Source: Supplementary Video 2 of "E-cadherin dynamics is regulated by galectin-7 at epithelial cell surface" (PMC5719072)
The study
The authors ask what galectin-7, a small soluble lectin made in stratified epithelia such as the epidermis, does in collective migration and cell-cell adhesion of keratinocytes. They use HaCaT cells, an immortalised human keratinocyte line, and stable clones expressing an shRNA against galectin-7.

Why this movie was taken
It shows the shGal7 #2 clone, the clone with the least galectin-7; a separate movie shows control HaCaT cells. Cells were grown to confluence against a PDMS insert on a fibronectin matrix, the insert was removed to leave a free edge, and the cells were filmed on a Nikon Biostation for 24 h. Single panel, greyscale transmitted light (looks like phase contrast), no fluorescent marker described. At the start the cell sheet is on the left and the cell-free area on the right. The printed clock runs from 00:00 to 24:00 (hours:minutes); 241 frames, so about 6 min apart if evenly spaced. No scale bar is visible in the frames shown.

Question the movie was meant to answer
With galectin-7 reduced, how do cells at the free edge move over 24 h, and how do neighbouring cells move relative to one another?

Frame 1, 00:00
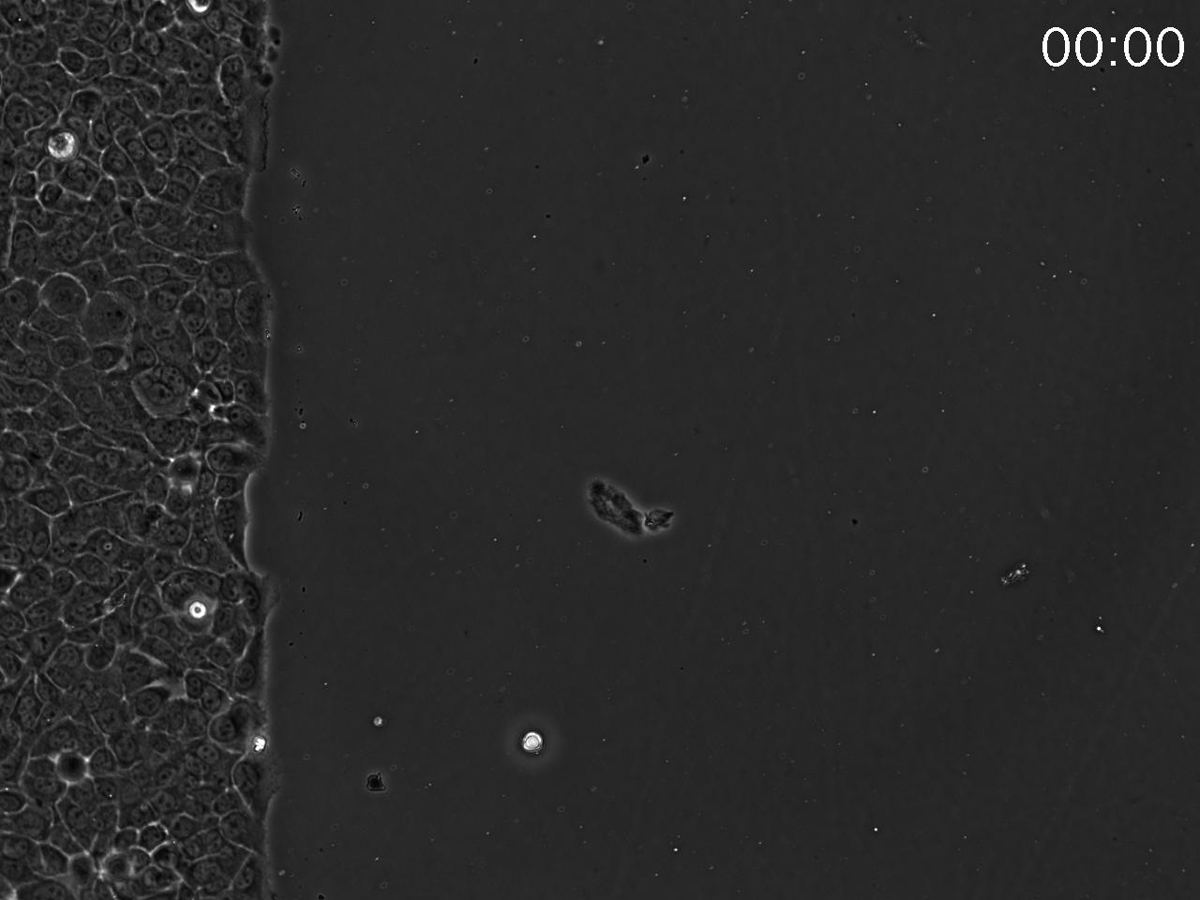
These keratinocytes form a confluent epithelial sheet that has just lost its neighbour on one side, the PDMS insert. In such sheets, cadherin junctions and desmosomes couple cells mechanically, while integrins grip the fibronectin and actin-driven lamellipodia pull edge cells into free space. Followers move along because tension passes through the junctions and they crawl themselves. Galectin-7, a glycan-binding lectin, could tune this coupling. This clone makes very little of it, so the movie probes whether the front still advances and whether neighbours keep their places or slide past one another.

For now the sheet is packed and barely mobilised. Polygonal cells meet along continuous borders, with nuclei and nucleoli visible, so low galectin-7 has not prevented a cohesive monolayer from forming. The margin is nearly straight, moulded by the insert, and several border cells lie elongated along it; its smooth, shallow concave stretches suggest contractile tension, perhaps from marginal actin. Only a few thin, flat skirts extend from edge cells, probably early lamellipodia, and no leader cells stand out. Cell size varies, with a few large, spread cells among small ones. Scattered bright, round cells may be dividing, dying or loosely attached; one frame cannot tell, nor can it show motion.

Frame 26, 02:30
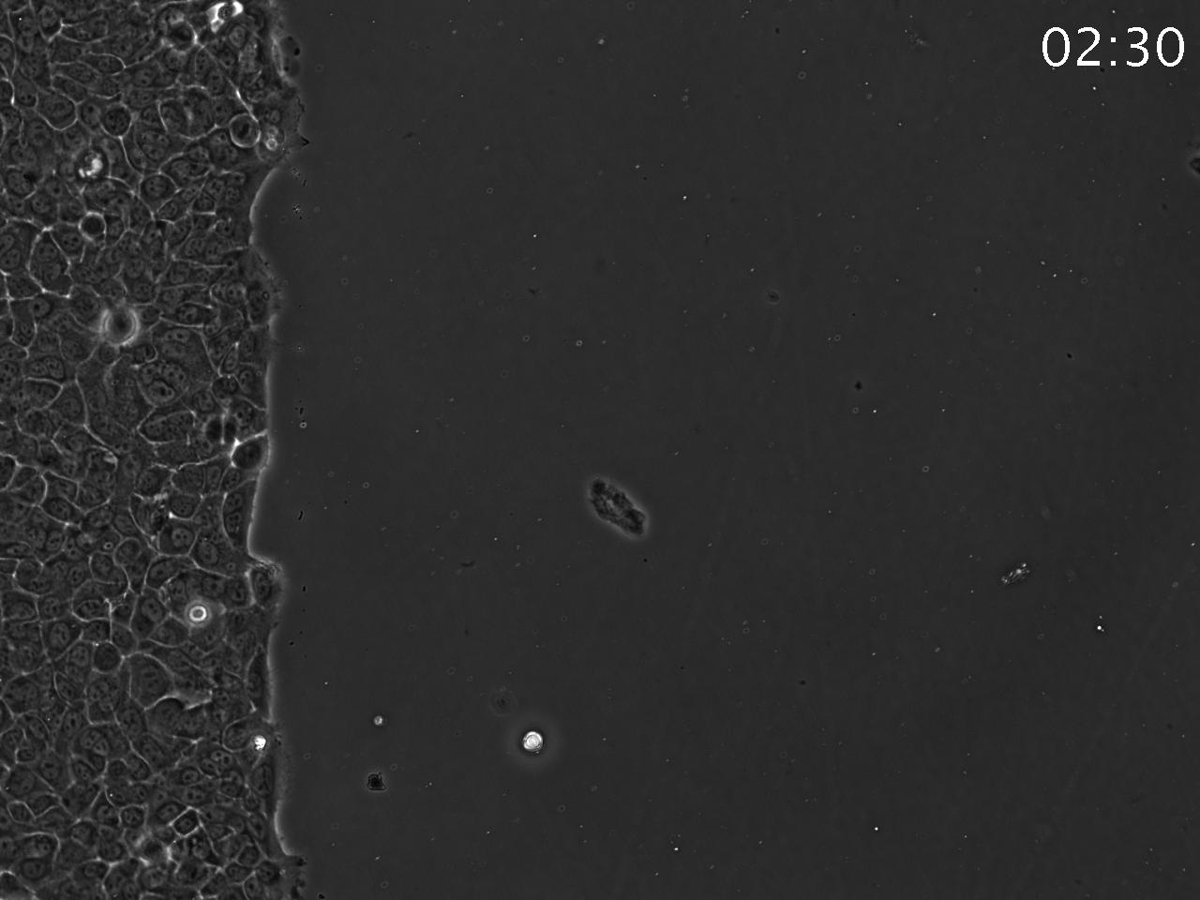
The shGal7 sheet is still in a slow start-up phase. After two and a half hours its front has advanced only slightly and unevenly, by less than about one cell width, and no leader cell has emerged. Edge cells push thin, ruffled skirts forward at a few points, probably lamellipodia, while the stretches between them hold back as smooth arcs. The upper arc has deepened mainly because the cells flanking it advanced, which fits a contractile marginal actin cable restraining protrusion, although actin is not labelled. Some ragged material at the margin is drifting debris that lodged there.

Behind the edge, borders remain continuous. A refractile cell in the upper sheet shifts toward the margin, while others lower down barely move, so motion is not uniform; slower neighbour sliding remains undecided. A large flat cell rounded up between 01:12 and 01:42 and stays round, probably entering mitosis. Another, near the margin, rounded by 00:24 and now looks cleft, possibly dividing.

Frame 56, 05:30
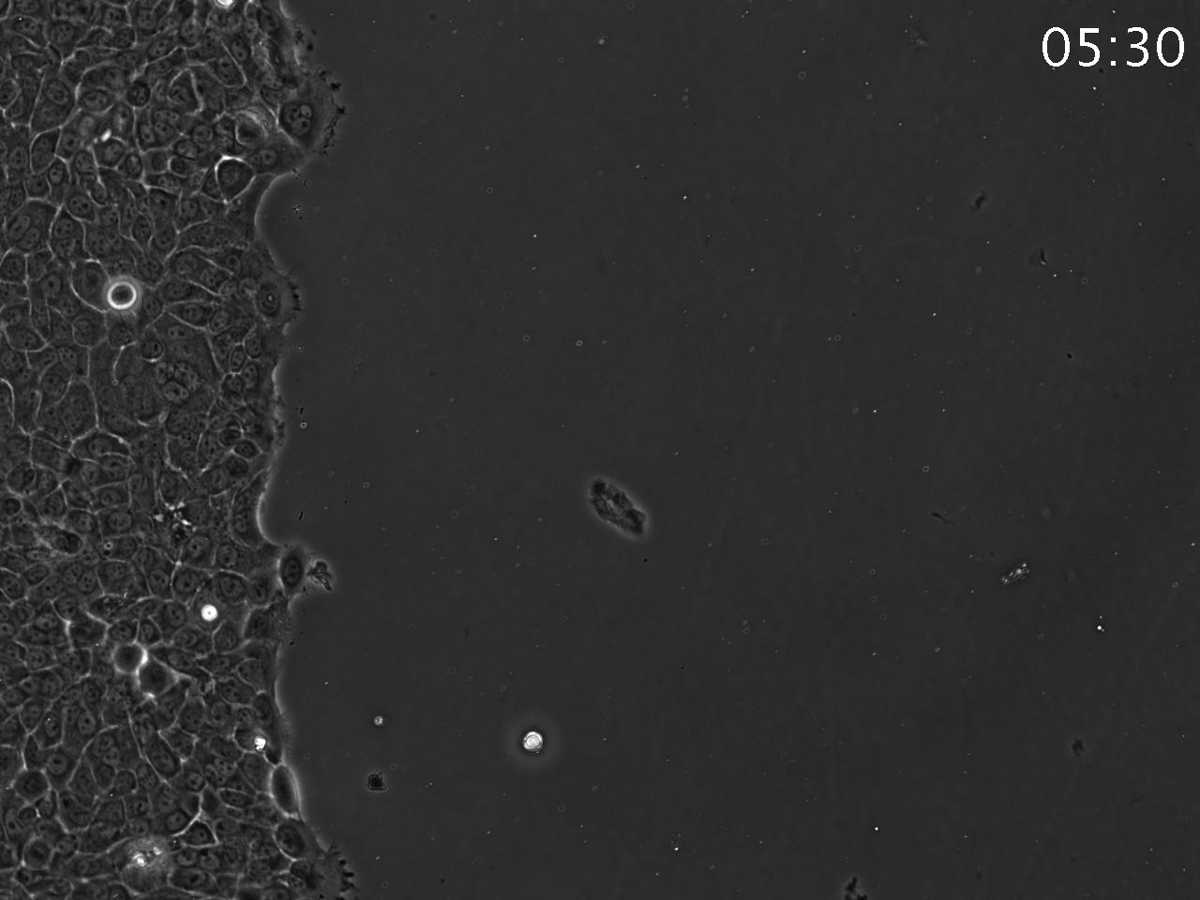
The shGal7 sheet is leaving its start-up phase, but as separate outgrowths rather than one even front. Near the upper margin a large, flat cell with a ragged lamellipodium now pulls ahead, gaining roughly one cell width, mostly after 04:00. A second outgrowth forms at the lower end, and between them a single edge cell juts out while the arc beside it barely moves. Protrusive cells thus probably act as early leaders while contractile margin holds the rest back. All three stay attached to the sheet, so low galectin-7 has not yet let edge cells escape.

Inside, contacts persist and displacements are modest and differently directed. The large cell I called probably mitotic is still round after almost four hours, undivided and more refractile, so arrest or extrusion now seems likelier. A margin cell rounded by 03:00 and flattened by 04:30, probably dividing. Another large cell rounded by 04:30 beside an already present smaller neighbour, so that pair need not be daughters.

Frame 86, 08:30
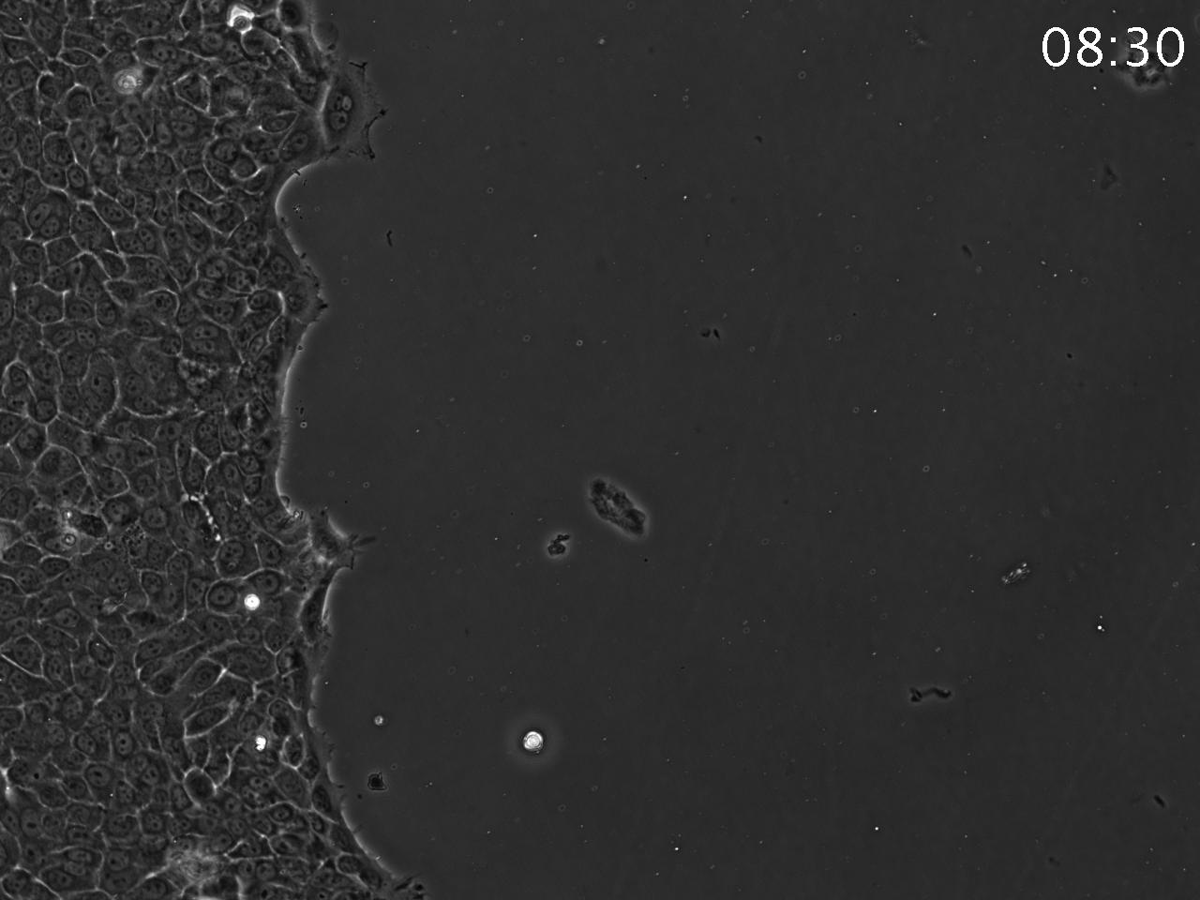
The shGal7 sheet now moves as a body, because follower cells advance as well as edge cells. A bright round body, the row of bright puncta and the large multinucleate cell several rows back shift edgeward by different amounts, up to about one cell width, while another bright body near the margin hardly moves. Coupling therefore looks loose or regionally uneven, though the bright bodies may only rest on the sheet.

The front has become more scalloped. The upper leader and lower outgrowth gain about one cell width or more, the arcs less. The middle edge cell catches a clump of drifting debris by 07:18, spreads a ragged lamellipodium and moves forward obliquely; the clump ends up behind its nucleus, as rearward surface flow or the cell's own advance would do. The cell below it stretches along a smooth margin, probably under tension. No edge cell detaches.

Cells divide in place. The refractile round cell splits in two at 05:54–06:00, after more than four hours round, and flattens by 06:30, so it was in a prolonged mitosis, not being extruded. A lower-margin cell rounds by 05:42, shows a probable metaphase plate at 06:12 and is two cells at 06:18, still in the sheet.

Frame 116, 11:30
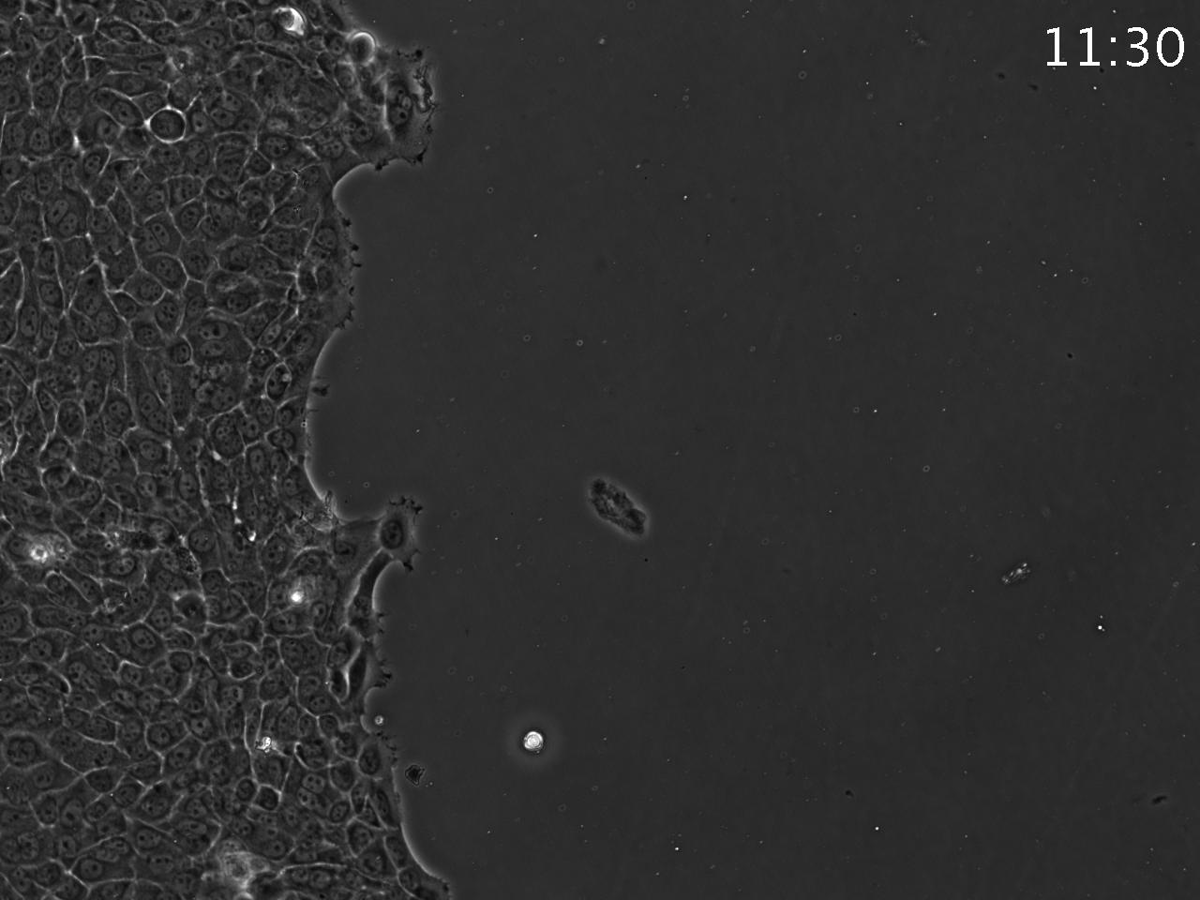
The shGal7 sheet keeps advancing as a connected body, but speed still varies along its margin. The upper arc, which had lagged, gains nearly two cell widths and bears small protrusions along part of its edge, whereas the smooth arc below gains less than one, perhaps still restrained by contractile tension. The middle leader pushes its nucleus and ragged lamellipodium well beyond its flanks. The cells below it stretch into slender arches but stay attached, suggesting that load still passes through their contacts.

Followers share this drift: the bright puncta, the multinucleate cell and the refractile body behind the middle leader shift edgeward by about one cell width. A lower bright body barely moves as the margin beyond it advances, so cells may slide past it, or it may be poorly attached to them. Nearby, cells retract and their borders brighten at 09:00–09:30, then settle by 10:30, suggesting transiently loosened contacts or local contraction.

A margin cell on the upper arc rounds, looks cleft at 10:30 and flattens by 11:00, probably dividing.

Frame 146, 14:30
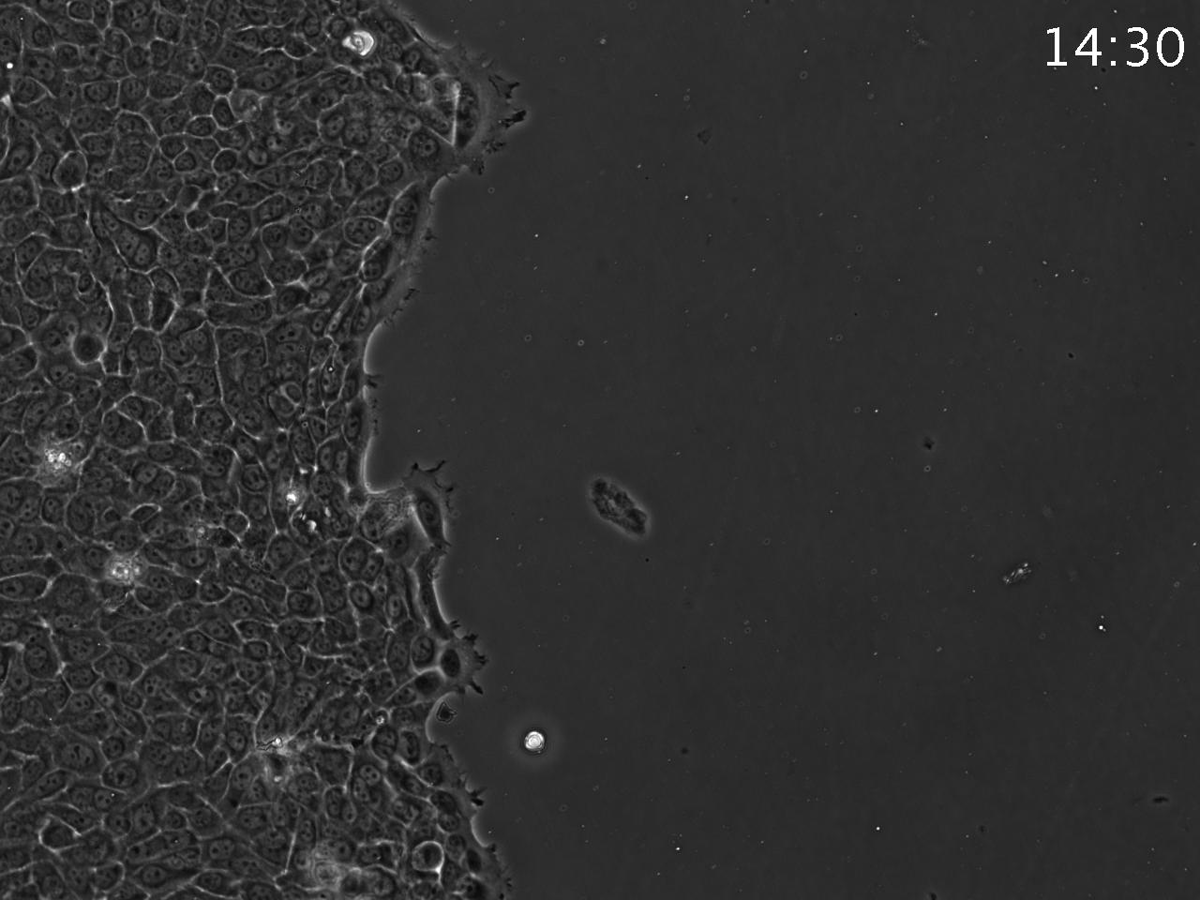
The shGal7 sheet now flows more evenly, with followers moving as fast as the edge or slightly faster. The upper leader gains about two cell widths. The smooth arc gains more than one, while the middle leader stalls until about 13:00 and then gains less than one. The arc is therefore catching up despite few visible protrusions, which weakens my idea that contractile tension restrains it; crawling followers and pull from its flanks probably carry it. Cells behind the upper arc lie elongated along the margin, and all visible edge cells stay attached, including a new spiky outgrowth below the slender arches.

Bright landmarks well inside the sheet and near its lower end travel just over two cell widths, at least as far as the edge, so followers are not simply towed. The lower bright body between them barely moves. Cells evidently pass it, but it may be anchored to the substrate, so it is poor evidence for weak cell-cell coupling. The refractile body behind the middle leader hops about three cell widths back across the sheet between 13:24 and 13:54 and settles beside the bright puncta. It therefore lies loose on top, so I should not have counted it as a follower.

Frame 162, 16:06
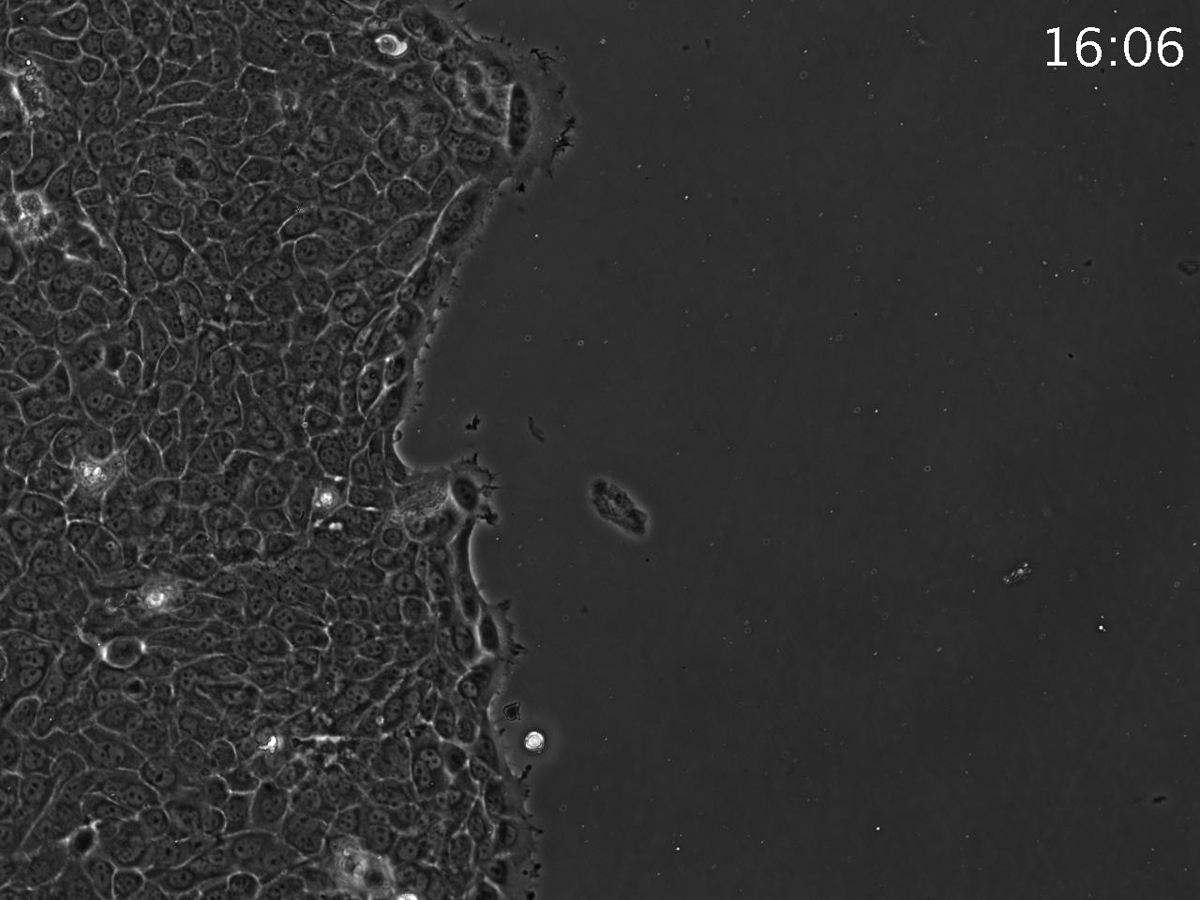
The shGal7 sheet now moves almost as one body. Edge cells and followers gain roughly one cell width, although the upper leader and the upper part of the arc beneath it gain somewhat more. Three bright landmarks well inside the sheet advance by similar amounts, and their spacing changes little. The one nearest the lower half also slips along the margin, so there is mild shear. Low galectin-7 therefore does not prevent coordinated drift here, although small neighbour swaps could escape this check. The lower bright body again stays put, and a thin bright strand now extends from it edgeward. Passing cells are probably drawing out attached material, which favours substrate anchoring.

Followers are also cycling. The dark round cell deep in the sheet looks cleft at 15:18, then flattens as an apparent pair, and other cells round briefly and flatten, probably dividing. A large cell that rounded by 15:00 has become bright and irregular, so blebbing, failed division or death are all possible. No edge cell detaches.

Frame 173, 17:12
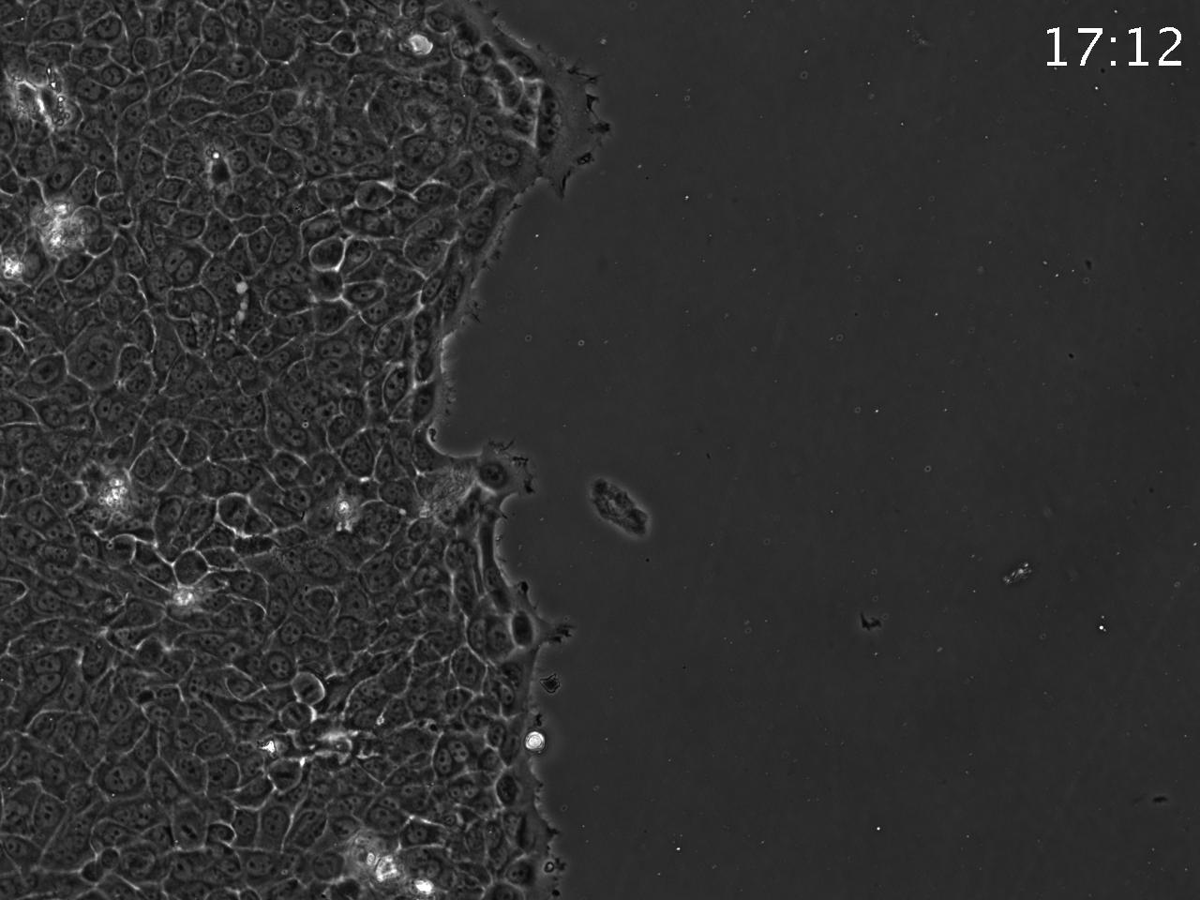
The shGal7 sheet keeps drifting as a connected body. Upper leader, middle leader and spiky lower outgrowth each gain a little under one cell width, the smooth arc about as much or slightly less, and none detaches. Landmarks deep in the sheet gain similar distances, but the upper two also slide along the margin toward the lower half while the next one down goes straight edgeward, so they draw closer. Neighbouring regions therefore shear or compress slightly, though this does not show that individual cells swap neighbours.

Contacts look less settled in patches. From about 16:48, cells behind the arc, between the deep landmarks and around the lower bright body round up, and their borders brighten. Mitosis explains much of this: several rounded cells around the lower body carry a dark bar at 17:12, probably a metaphase plate, and one behind the arc that rounds by 16:48 sits as an apparent pair at 17:12. Others may be contracting, especially where cells pass the stationary body, whose strand has become patchy. The large round cell deep in the lower sheet flattens by 16:36.

